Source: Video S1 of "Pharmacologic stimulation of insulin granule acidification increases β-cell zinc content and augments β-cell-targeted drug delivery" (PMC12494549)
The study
The authors look for compounds that change the zinc content of insulin-producing pancreatic β-cells, ask how such compounds act, and test whether they affect delivery of a zinc-binding drug to β-cells.

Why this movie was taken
It is the vehicle (DMSO) control for live imaging of zinc in islet cells; a companion movie shows cells given the test compound GR-46611. Islets from Ins2-Cre ROSA mT/mG mice were dispersed, plated in 384-well plates and left to attach for 24 h. β-cells express mEGFP (green); non-β-cells express mTomato (red). Blue is TSQ, a membrane-permeable dye that fluoresces when it binds zinc. TSQ and vehicle were added together at time 0 and imaging on an Operetta CLS began immediately. Single merged view, followed over 4 h; the supplement says "1 time frame per sec", probably the playback rate. The real interval between frames is not stated, and no clock or scale bar is visible in the frames supplied.

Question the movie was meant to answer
Without the test compound, how does the zinc signal behave over time in β-cells and in non-β-cells?

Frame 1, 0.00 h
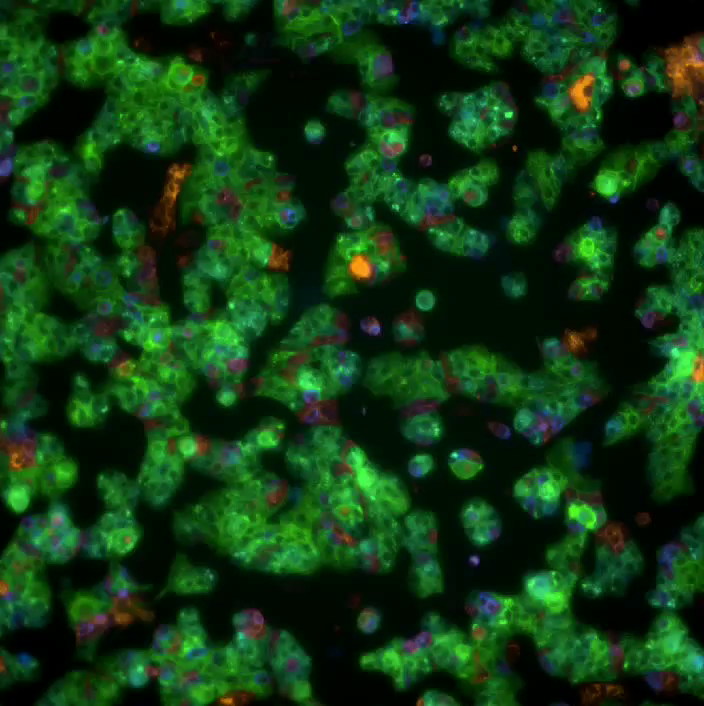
The movie follows dispersed mouse islet cells that have reattached as sheets, small clusters and scattered single cells. Cre driven by the insulin promoter has switched β-cells to membrane mEGFP, which outlines packed cells around dark nuclei and shows that β-cells dominate. Non-β-cells keep mTomato and sit singly, in small groups or as thin strips between β-cells; they probably include α- and δ-cells, endothelium and stroma. The few intensely bright mTomato masses may be dense or dying cells, or autofluorescent material.

β-cells are known to be exceptionally zinc-rich, because the transporter ZnT8 loads zinc into secretory granules, where it helps insulin pack as hexamers that are released by exocytosis. TSQ enters cells and reports accessible zinc, including some protein-bound zinc, so its signal depends on dye uptake as well as zinc content. With vehicle alone, the experiment asks how that signal settles and drifts in each cell type.

TSQ signal is already present at this first time point, so dye entry is fast. It is uneven: it overlaps mEGFP across many β-cells, with brighter perinuclear patches in some, and also stands out in scattered cells with mTomato or little mEGFP. Zinc labelling is therefore not exclusive to β-cells, and loading may still be incomplete.

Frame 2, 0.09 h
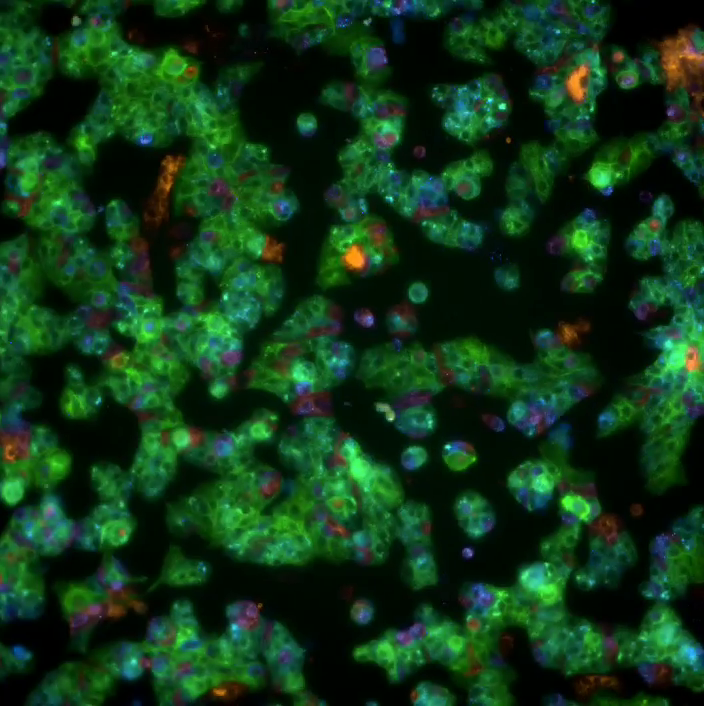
The β-cells are probably still taking up TSQ and equilibrating it with their accessible zinc. The signal over mEGFP cells rises by almost half in these first minutes and becomes more granular, most clearly in compact clusters and along the margin of one large sheet. In a tapered β-cell, bright puncta gather at the end opposite its thin process. Zinc-rich secretory granules are a natural source, although lysosomes or other vesicles that concentrate zinc or dye could look the same. The mEGFP membranes are also slightly crisper, so better focus explains some of the new granularity.

Non-β-cells load too: mTomato areas started brighter and gain about the same amount, roughly a third of their starting signal. This shared gain points to dye entry rather than a β-cell-specific process. Within β-cells the rise is uneven, and some neighbouring sheets stay weakly labelled, which may reflect differences in granule content, dye access or cell depth. Cells keep their shapes and neighbours while the whole field drifts together, so remodelling does not explain the increase. With only vehicle present, early dye loading is more likely than a true gain in cellular zinc.

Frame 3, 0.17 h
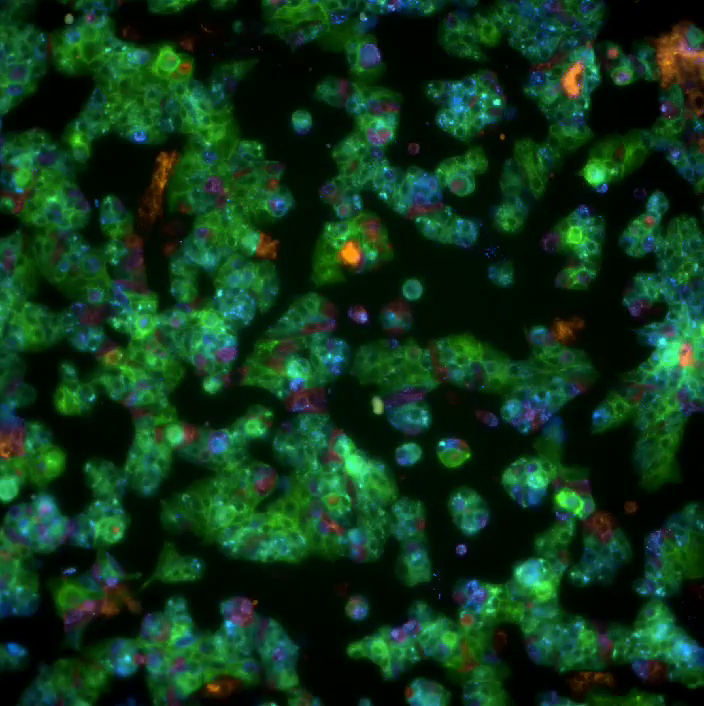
The TSQ signal continues to shift from a diffuse haze into discrete cytoplasmic puncta, and this now includes non-β-cells. In β-cells, specks sharpen around the dark nuclei of small clusters and along sheet margins, while the broad sheets stay weakly labelled. The mixed group of mTomato cells beside a β-cell sheet, and a small round cell lying alone, also turn from smooth to speckled. Dye is probably still partitioning into zinc-holding or acidic vesicles, although sharper focus again contributes.

Puncta in both cell types weaken insulin granules as the only source. α-cells are known to carry ZnT8 and granular zinc too, and lysosomes could concentrate zinc or dye in any cell. A few TSQ-bright specks also lie in cell-free space, one group newly visible. These could be debris or poorly soluble dye, so some specks over cells may not be intracellular zinc.

The cells themselves keep their shapes and neighbours, so vehicle and dye cause no visible early damage.

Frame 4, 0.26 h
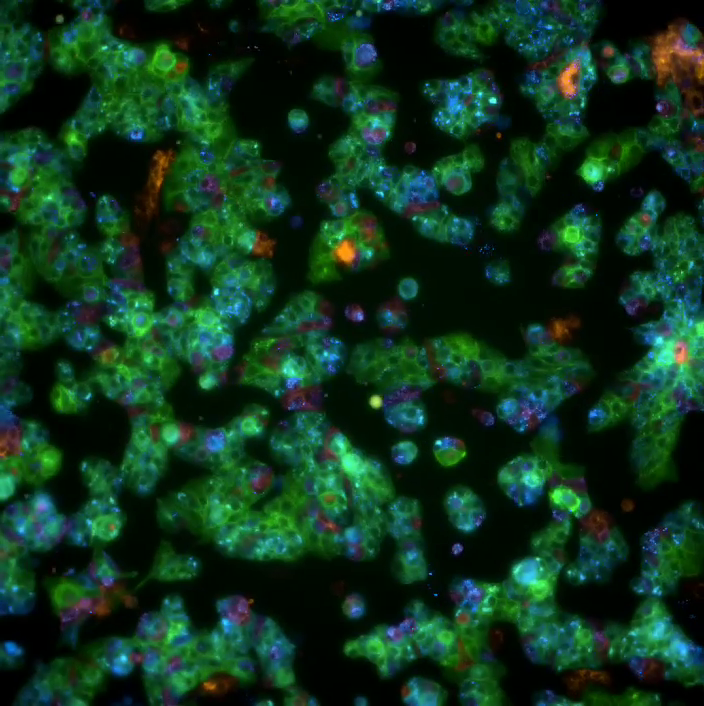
The β-cells keep loading TSQ at about the pace of the previous few minutes, and the signal is still settling into punctate compartments. The compact, strongly labelled cluster gains brighter specks around its nuclei, as does one large rounded cell body in a mixed cluster, while specks in neighbouring mTomato cells stay distinct. mTomato areas gain slightly less than mEGFP areas, so the two populations, unequal at the start, are drawing closer. Much of the labelling persists in the same cells and regions, consistent with stable vesicle populations, although the frames cannot separate secretory granules from lysosomes.

Dye access alone now looks a weaker explanation for the patchiness. In one small isolated group, a strongly mEGFP-positive β-cell remains nearly TSQ-dark while its partner, carrying mTomato, is bright, although both face open medium. They probably differ in accessible zinc, granule content or dye handling.

Specks in cell-free space also look slightly brighter and keep their relative positions, so they are probably attached residue or dye; some of the cellular gain could likewise be dye accumulation or focus. Cells keep their shapes and neighbours, with no clear vehicle damage.

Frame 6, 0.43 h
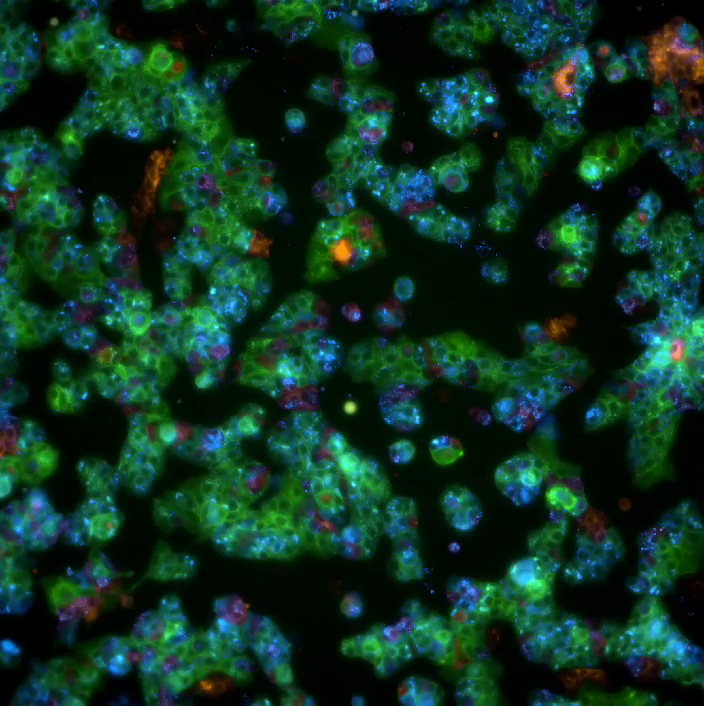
Β-cells in the broad sheets now join the punctate labelling: TSQ specks appear around nuclei across several sheets that had stayed weakly labelled, and the band along the lower margin of one large sheet brightens. Brightness rises evenly through the interval, but most of the new specks appear in its first half, together with sharper mEGFP membranes, so focus accounts for part of the granularity. The brightness gain still suggests that the sheets were loading slowly rather than lacking accessible zinc, so part of the earlier patchiness probably reflected slower dye uptake or equilibration.

Non-β-cells change in the same direction, with clearer specks in several mTomato-associated cells. A parallel rise in both cell types fits dye accumulation in vesicles better than a β-cell-specific zinc gain. The strongly mEGFP-positive β-cell paired with a TSQ-bright partner stays nearly dark, so a lasting difference between individual cells remains.

Clusters keep their shapes and contacts. One round, bright body slides past its stationary neighbours, probably a loose dead cell or debris carried by the medium rather than a crawling cell.

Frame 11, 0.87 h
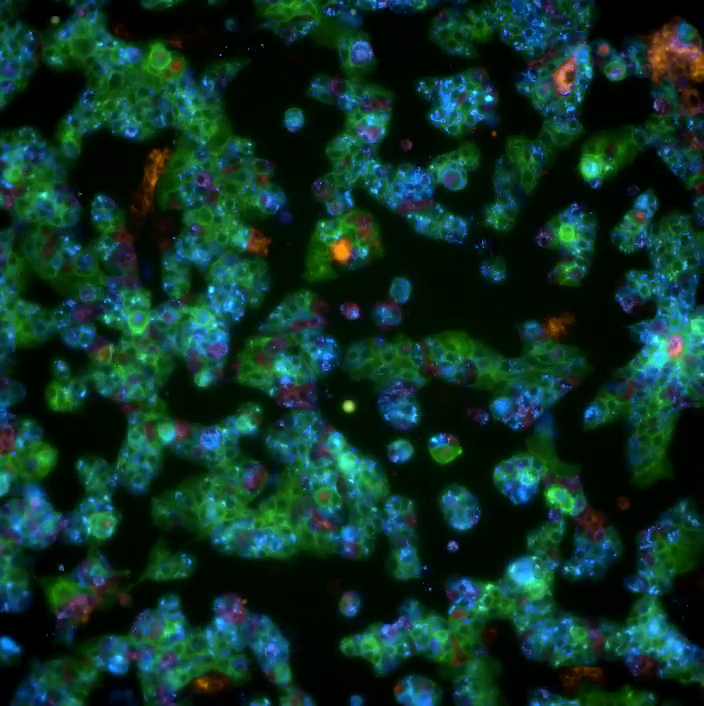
The β-cells continue to gain TSQ signal, but more slowly: brightness over mEGFP cells rises by about a sixth, with no sudden jump, while mTomato areas rise by about a tenth. The specks do not become denser or sharper; they look softer, as do the mEGFP membranes, so a slight loss of focus blurs them while the cells go on filling. The gain is therefore not a product of sharper focus. This shared slow rise still fits dye equilibrating with existing zinc stores, or accumulating in vesicles, better than a β-cell-specific change in zinc.

Slow loading does not explain all the patchiness. Broad, flattened mEGFP-positive cells at sheet edges and the β-cell paired with a bright partner remain TSQ-poor while nearby cells fill. Those β-cells may carry fewer zinc-loaded granules, perhaps because some are losing their mature state in culture; thin, spread cytoplasm would also give less signal per area.

One lone round β-cell shifts and stretches toward a neighbouring doublet that carries both reporters, and the narrow gap between them closes at about 0.7 h. This may be early reaggregation, which dispersed islet cells are known to undergo, although contact alone does not show adhesion. Other clusters keep their contacts and outlines, with no new blebbing or detachment.

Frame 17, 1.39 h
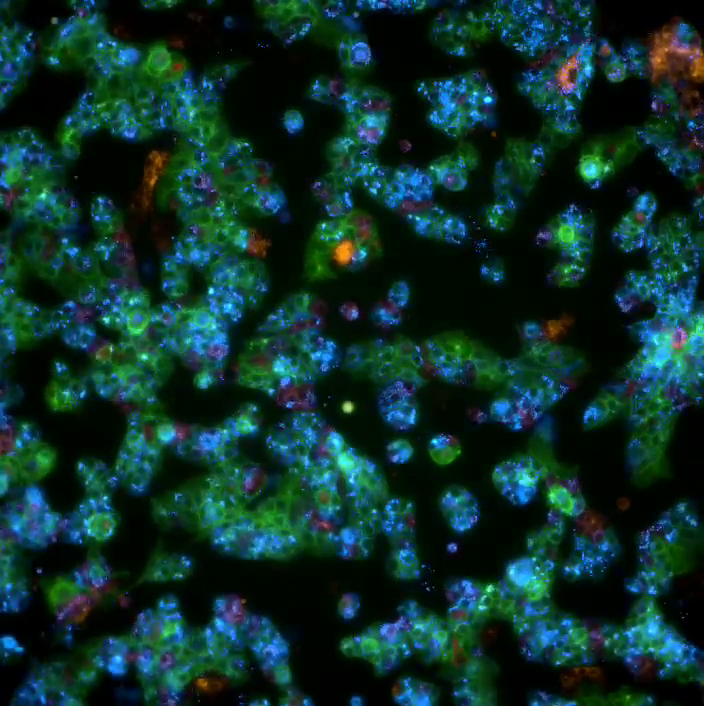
The β-cells keep concentrating TSQ into discrete vesicles, and the gain now reaches deeper into the sheets: perinuclear puncta multiply in cells that were mostly hazy, including the interior of the large sheet whose margin filled first. The increase is gradual, so slow partitioning of dye into zinc-holding or acidic compartments remains likelier than a sudden zinc release or influx. A small isolated oval cluster of several cells shifts from mostly hazy to clearly speckled labelling, as does the β-cell that recently touched a neighbouring doublet, which fits redistribution within cells, although a change in focus could also do this.

Non-β-cells take part again. A compact mTomato group between two β-cell sheets acquires distinct specks and is only slightly dimmer than nearby β-cells; across the field the two reporter populations now average nearly the same TSQ signal. In human islets a different zinc probe labels β-cells brightest and α-cells at an intermediate level (PMC10567109), so substantial zinc in some non-β-cells is plausible, although overlapping β-cells could add signal in this view. The scattered specks in cell-free space also become clearer, so part of the change probably comes from dye deposition or focus.

The paired, TSQ-poor β-cell begins to lose its pointed edge and looks rounder. Its mEGFP weakens, but so does mEGFP in other TSQ-poor β-cells, so reporter bleaching explains the dimming; only the rounding suggests retraction. Elsewhere, contacts hold.

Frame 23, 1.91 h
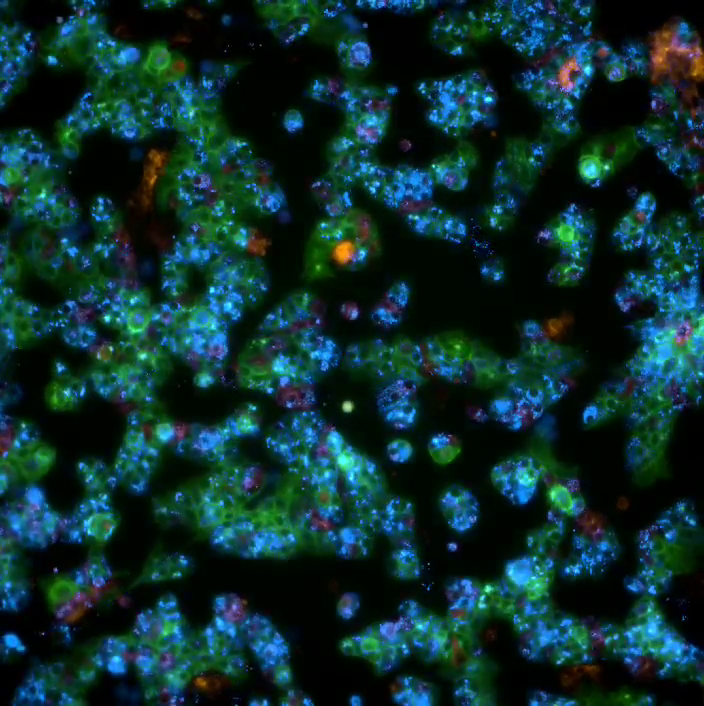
The β-cells keep adding TSQ puncta in small steps, with no sudden rise or loss that would suggest a burst of zinc release. The gain is modest and spread across most sheets and clusters, at a little under a tenth of their signal. The thick, mixed mass at one edge of the field is among the regions that brighten least; specks emerge there from the haze, and its cells shift slightly, so redistribution or focus explains its change better than late filling. Slow equilibration with existing stores still fits best.

Much of the pattern is now stable: the same cells and vesicle-rich patches stay bright, while the centre of the large sheet and some flattened mEGFP-positive cells remain TSQ-poor. After nearly two hours, this favours lasting differences in zinc-loaded vesicles or dye handling between β-cells.

mTomato areas gain by a similar proportion and keep their puncta, so the two cell types still move together. The paired β-cell finishes rounding but stays intact, so progressive damage is not evident, and clusters elsewhere hold their contacts.

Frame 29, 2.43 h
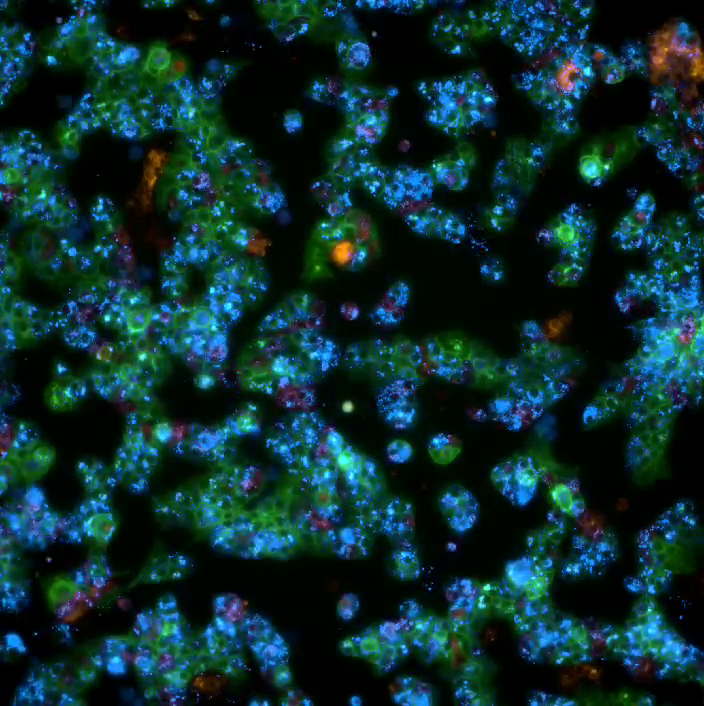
The β-cells are nearing a steady TSQ distribution: the same vesicle-rich cells stay bright, mean brightness hardly rises, and the haze between puncta thins. The puncta do sharpen, but most of this happens at once, at about 2.0 h, when mEGFP membranes in TSQ-poor cells sharpen too. A focus shift therefore explains the step better than zinc release, influx or a sudden move of dye into vesicles. In the tapered β-cell, puncta still lie opposite its thin process, so its labelled vesicles keep their overall polarity even if individual vesicles move unseen.

Non-β-cells show the same trend. Specks become more distinct in the mTomato cell embedded in the large sheet and in the mTomato strip beside a TSQ-poor β-cell, probably for the same reason. The centre of that sheet remains poorly labelled even in better focus, which strengthens the case for lasting differences in vesicular zinc or dye handling between β-cells.

The paired β-cell remains round and intact, and clusters keep their contacts, so vehicle and dye still cause no clear progressive damage.

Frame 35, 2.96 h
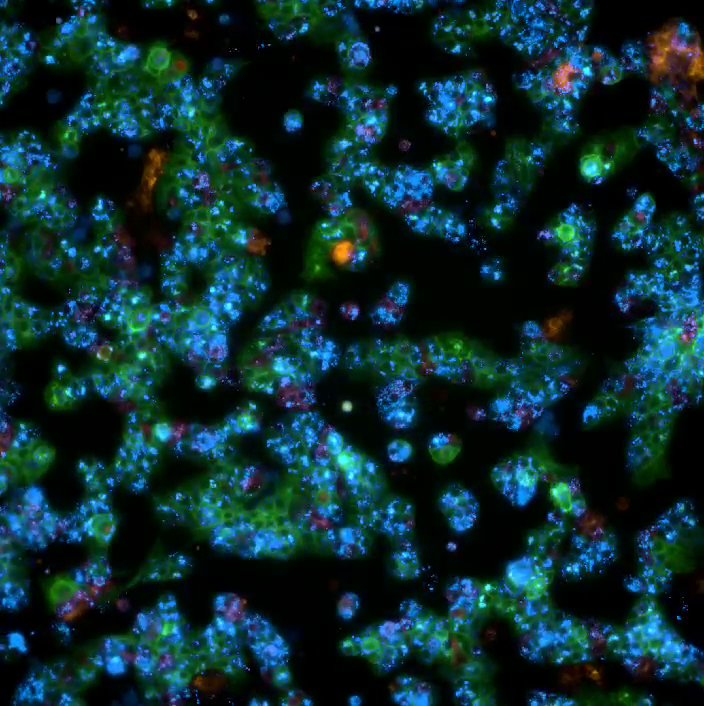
The β-cells now hold a nearly steady TSQ pattern. Vesicle-rich cells and sheet margins stay bright, individual puncta shift only slightly, and no patch clearly fills or empties. This supports dye partitioning having largely levelled off, though the brightest patches may be near the display limit, which would hide further gain. A stable signal does not mean static granules. β-cells are known to secrete only a small fraction of their granules per hour without strong stimulation, so basal release and replacement could continue without visibly altering the zinc pool.

Non-β-cells likewise keep their puncta, including the mTomato cell embedded in the large sheet. The honeycomb of mEGFP membranes in that sheet's centre looks slightly crisper yet remains TSQ-poor, so poor focus alone does not explain its weak labelling.

The tapered β-cell keeps its process and polarized puncta, the paired β-cell stays round, and clusters hold their contacts, so vehicle and dye remain well tolerated by visible shape.

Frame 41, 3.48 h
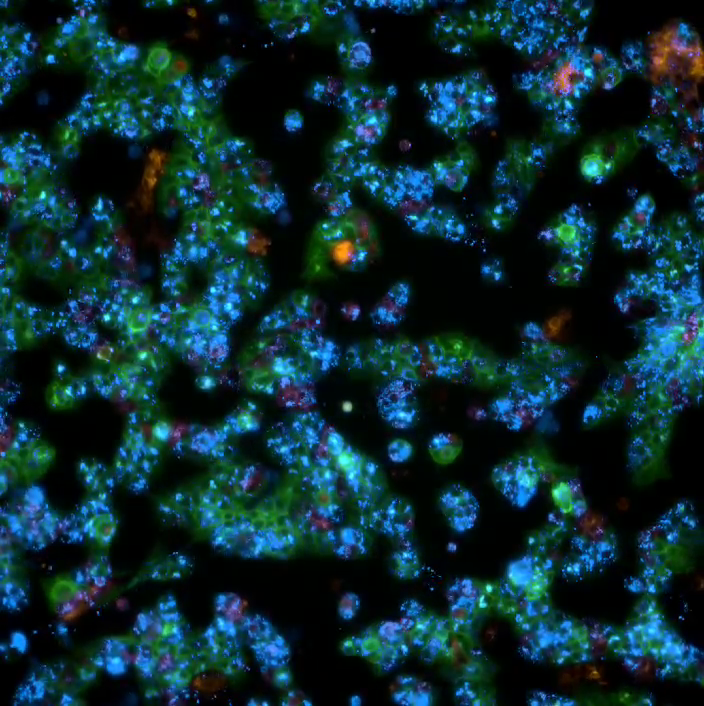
The β-cells hold their TSQ plateau: the same cells, sheet margins and perinuclear patches stay bright, and no patch clearly fills or empties. The speckled pattern keeps its layout, including the small oval cluster standing alone beside the sheets and the specks on cell-free ground beside a β-cell strip. Slight softening or sharpening of puncta comes and goes between successive views, as expected from focus wobble rather than zinc moving into or out of vesicles.

The lack of visible loss also says something. Any TSQ bleaching, dye export or basal granule release must be small or offset by dye re-entry and granule replacement, although saturated patches could hide modest changes.

Non-β-cells likewise keep their puncta, with no divergence from β-cells. The large sheet's centre and the mEGFP-rich half of the isolated pair remain TSQ-poor, so those cell-to-cell differences outlast loading. Contacts and outlines hold, with no new blebbing or detachment.

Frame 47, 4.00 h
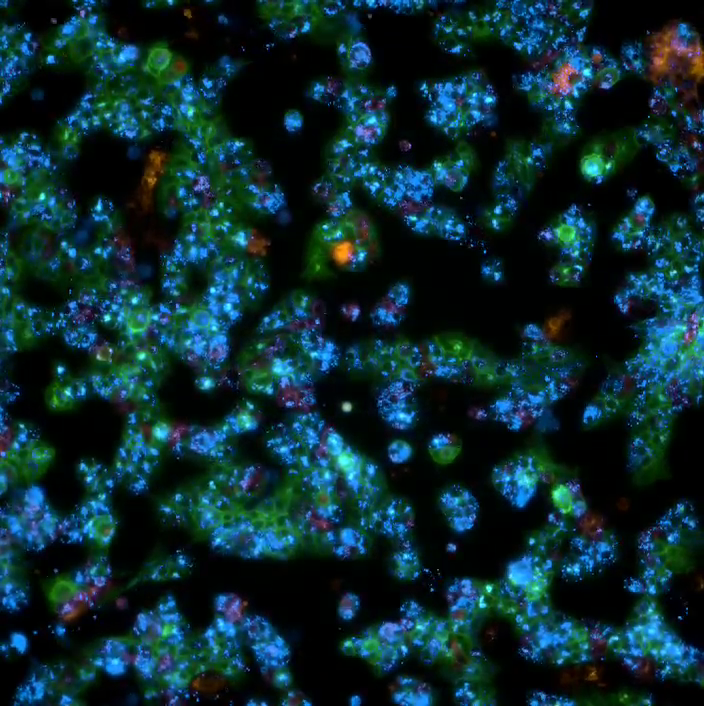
The β-cells end the movie on the same TSQ plateau: vesicle-rich cells and sheet margins stay bright, the large sheet's centre and the mEGFP-rich half of the isolated pair stay TSQ-poor, and specks shift only slightly. Non-β-cells keep their puncta too. Beside a small TSQ-bright cell, a faint speckled strip with mTomato becomes a little clearer in the gap between two clusters. It may be a thin non-β-cell extension spreading across the plate, although a focus shift could also reveal it.

With vehicle, then, both cell types label quickly, reach about nine tenths of their final signal before two hours and then level off, with no visible net loss and no clear damage. mTomato areas started brighter, while β-cells gained more in proportion, and both end at nearly the same mean. Over the same four hours, mEGFP and mTomato in TSQ-poor cells lost about two fifths of their brightness, probably by bleaching, which makes the merged view look more TSQ-dominated than the TSQ rise alone would. The shared time course still points mainly to dye equilibration. Any effect of GR-46611 must be judged against this rising baseline, because a compound that changed dye uptake or vesicle pH could mimic a zinc change. Saturated patches leave small drifts unresolved.

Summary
Β-cells concentrate zinc in secretory granules, where ZnT8 is known to load it for insulin packing. TSQ must enter cells and reach such stores before it reports them. At 0.00 h the dye gave a diffuse, uneven signal in both mEGFP β-cells and mTomato non-β-cells. By 0.26 h puncta had appeared around nuclei in compact β-cell clusters. The signal completed half its rise by about 0.35 h, and by 1.39 h puncta filled most β-cell sheets. Labelling reached about nine tenths of its final level before 2 h and then kept nearly the same pattern to 4.00 h. Some of the speckling came and went with focus, including a step at about 2.0 h when membranes sharpened too.

Non-β-cells became speckled in parallel. Some β-cells remained TSQ-poor throughout. Most clusters kept their shape, with no widespread blebbing or detachment. mEGFP and mTomato faded by about two fifths in TSQ-poor cells, probably through bleaching, so the merged view exaggerates the shift toward TSQ. The likeliest process is dye partitioning into existing zinc stores, but acidic vesicles, dye deposition and focus could contribute, and a slow true zinc gain cannot be excluded.

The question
The movie answers this largely in relative terms. Without GR-46611, displayed TSQ signal over β-cells rises nearly fourfold, from 0.00 h to a plateau after about 2 h. mTomato areas start brighter, rise a little over twofold on the same schedule, and end at nearly the same mean level. The movie therefore shows no clear β-cell enrichment, although β-cells hold the brightest patches. In human islets another zinc probe labels β-cells brightest and α-cells at an intermediate level (PMC10567109), so overlapping β-cells may inflate the mTomato areas here.

The movie does not show whether total or free zinc changed. Dye loading is confounded with zinc, about 1% of the cell area reaches the display limit, overlapping cells blur cell identity, and the frame interval is not verified. The companion with GR-46611 climbs to its own plateau on almost the same schedule, so a rise over time is not by itself a drug effect.

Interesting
Β-cells differ lastingly in TSQ. The mEGFP-rich half of the isolated pair stays dark, but it is an exception: across the field, TSQ-poor β-cell areas are mostly those with weak mEGFP, such as thin, spread cells, and the strongest mEGFP areas tend to end TSQ-bright. Thickness explains part of this; fewer mature granules could explain cells like the exception. I am confident of the difference, but not of its cause. Staining the same cells for insulin, ZnT8 and MAFA, plus a second zinc sensor, would test it.

A round mEGFP cell shifts toward a nearby doublet carrying both reporters, touches it at about 0.7 h, and remains attached in outline to the end. This may be early islet-cell reaggregation. Contact looks likely, but adhesion is unproven. Faster imaging with E-cadherin staining or blockade would tell.

Puncta occur in cells of both reporter types, and in the tapered β-cell they gather opposite its process. They could be secretory granules or lysosomes; I am unsure which. In the companion given GR-46611 with bafilomycin A1, TSQ signal rises for about an hour and then falls to about a quarter of its peak, which suggests that retaining it needs acidic vesicles, but both candidates are acidic and no bafilomycin-alone movie is listed. Colocalization with insulin, glucagon and LAMP1, zinc chelation with TPEN, and ZnT8-deficient islets would separate these.

